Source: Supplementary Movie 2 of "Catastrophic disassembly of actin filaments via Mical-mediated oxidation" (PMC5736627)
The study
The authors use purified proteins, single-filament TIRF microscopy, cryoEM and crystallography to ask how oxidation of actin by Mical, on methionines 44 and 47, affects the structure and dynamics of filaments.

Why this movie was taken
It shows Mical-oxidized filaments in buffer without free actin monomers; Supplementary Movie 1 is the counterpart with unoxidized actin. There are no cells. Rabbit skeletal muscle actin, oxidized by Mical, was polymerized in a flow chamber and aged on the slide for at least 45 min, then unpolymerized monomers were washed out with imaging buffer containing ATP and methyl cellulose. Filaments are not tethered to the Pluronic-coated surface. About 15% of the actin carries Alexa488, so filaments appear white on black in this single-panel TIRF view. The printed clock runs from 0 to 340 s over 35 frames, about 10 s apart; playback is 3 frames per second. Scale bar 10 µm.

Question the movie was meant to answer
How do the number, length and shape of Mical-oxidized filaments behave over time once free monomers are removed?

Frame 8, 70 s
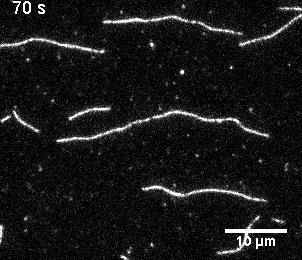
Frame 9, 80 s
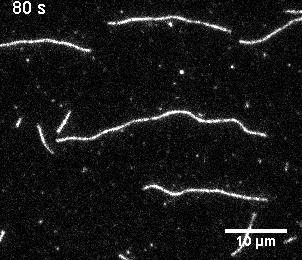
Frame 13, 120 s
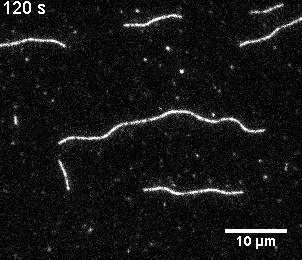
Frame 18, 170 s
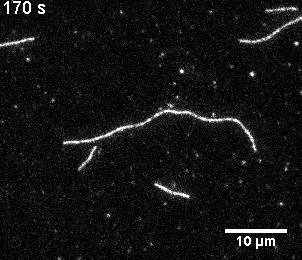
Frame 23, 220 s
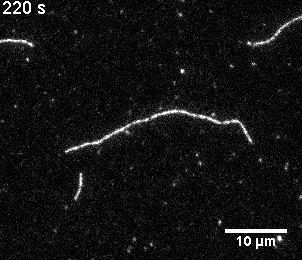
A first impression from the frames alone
Filaments with the same treatment wait for very different times, then switch abruptly to fast loss, regardless of length. Seen: the 13 µm filament holds until about 60 s, the 20 µm one until 100 s, and the 35 µm one until about 220 s with only a slight leak. Each then loses roughly 1–3 µm per 10 s, mainly at one end. The longest, with the most subunits, waits longest, so random internal events per unit length do not explain the delay. Inference: a single rare event at an end starts the collapse, such as loss of a cap, loss of a stretch with residual phosphate, or loss of a better-bonded terminal patch. The fast collapse itself is probably the authors' main result. The waiting time and its lack of dependence on length are the open part.

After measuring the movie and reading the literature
Oxidized actin filaments wait, then collapse from one end
Chemically oxidized actin filaments hold for different times and then suddenly shrink from one end; in the one filament that could be followed long enough, that end lost nothing measurable for 200 seconds while the other end slowly leaked.

Not tested here: filament polarity, nucleotide state, illumination dependence, and repetition in a second oxidized movie. The cause of the wait is therefore inference.

An actin filament has two unlike ends, and an end's stability depends on its last subunits' nucleotide. Mical oxidation makes ADP lattice very unstable. The first reader saw filaments wait different times and collapse abruptly regardless of length, and inferred one rare event at an end.

The step is real. A 36.7 µm filament shortens at 3 subunits/s until 215 s, then at 82; a 20.7 µm one holds until 100 s, then loses 86; a 13 µm one holds until about 60 s, then loses about 80. A step clearly beats smooth curves in 3 of 4 fitted filaments. None of six unoxidized filaments collapsed.

'Regardless of length' is not shown: six onsets give Spearman +0.6, p=0.21. The 13 µm filament also abuts a neighbour at 70 s, and its collapse stops at that neighbour's own length. Collapses can pause, in two filaments.

Speckles on the filaments let each end be followed separately. In the longest filament, the end that later collapses loses 0.02±0.08 subunits/s for 200 s while the other loses 3.03±0.21; the static end holds at three detection thresholds, and injected losses are recovered. This is 1 of 4 filaments with a usable pre-switch record. Two shorter ones show the opposite-end leak with a right end static only to within about 1 subunit/s. The 13 µm filament shows no leak on the left and perhaps 0.5 on the right, which does not fit. The 20.7 µm filament's apparent gain shows the error exceeds its formal value, and the longest filament's leak slowed to 0.86±0.27 after its switch.

Since capping protein abolishes catastrophes and leaves 1.7 subunits/s, the collapsing end is probably barbed. In that one filament, erosion of a long cap is unlikely; a tiny cap or other block failing in place fits better. Photoinduced pauses, reported by Frémont et al., remain a rival.

The core finding is the paper's. Fig. 1b plots scattered onsets, non-switching filaments and plateaus; Fig. 1c appears to be this movie's 20.7 µm filament; Supplementary Figs 2a and 3 show the same loss and its suppression by BeFx, phosphate or capping protein. What remains new is the end assignment in one filament. Speckle kymographs on many polarity-marked filaments at varied illumination would test it.

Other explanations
1. Protective stretch eroded from the fast end at about 2.6 subunits/s. Needs pre-switch loss at that end. Came out against in the 36.7 µm filament (would be 1.4 µm in 200 s; seen under 0.1 µm). The other three records are too short (30-80 s) to exclude slower erosion. Under 10% for that filament; open for others.

2. Photo-induced links pausing the end. Frémont et al. report photoinduced pauses in MICAL experiments, lasting minutes and resuming; Jégou et al. saw pauses starting at varied times. Two mid-collapse pauses here fit. For initial waits a link would have to exist at the end by frame 1. Needs varied illumination; cannot be run. About 20% for waits, 45% for pauses.

3. Uneven lattice (annealing junction, oxidation, labelling). The 20.7 µm filament pauses near a brightness step and the 13 µm collapse stops at a junction; 2 cases. About 15% for waits.

4. Surface sticking or bundling. The longest filament's right end wanders between x=251 and 276 px without shortening, and its brightness is single-like. About 5%.

5. Internal breaks. No fragmentation seen in the three named filaments and speckles stay fixed while one end recedes. The length argument does not test this. Under 5%.

6. Timing bias: washing precedes frame 1, so true zero is unknown and late, long filaments are over-noticed. Certain to affect wait statistics.

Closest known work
Nearest: PMC5736627, the source (opened): same switch, scattered onsets, barbed-end catastrophes and cap idea. Left as new: end-resolved loss within one uncapped filament before its switch.

PMC5331220, Frémont 2017 (opened at passages): MICAL1 speeds loss at both ends, barbed up to 50 and pointed 1.44±0.34 subunits/s; photoinduced pauses, excluded from their analysis. Same end asymmetry; no wait-then-collapse.

PMC3181223, Jégou 2011 (opened at passages): unmodified actin, gradual acceleration with random Pi release, pauses at varied times; no step collapse.

PMC9982024, 2023 review (opened at passages): 84 at barbed and 1.44 at pointed ends; lists 2.6 as the slow step.

PMC8452626, Grintsevich 2021 (opened at passages): hypothesizes that loss of an ATP cap exposes collapsing segments; no waiting analysis in the passages read.

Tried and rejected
Smooth acceleration: rejected in the 36.7 and 20.7 µm filaments and in the 13 µm one up to 100 s; undecided in the 14.6 µm one. Wait against length: undecided, n=6. Neighbour contact triggering the 13 µm collapse: fitted onset 56-64 s, contact at 70 s, n=1. End attribution by raw position: rejected because filaments slide. Registration fails at 330-340 s (longest) and 170 s (20.7 µm), not used for end rates; frame 3 of the 12.8 µm filament is also misdetected, so its end rates are unusable. End threshold 0.65 fails for left ends and for the 20.7 µm filament. Top-right filament: cannot separate sliding from loss. First control tracking used wrong seed boxes and returned nothing; redone.

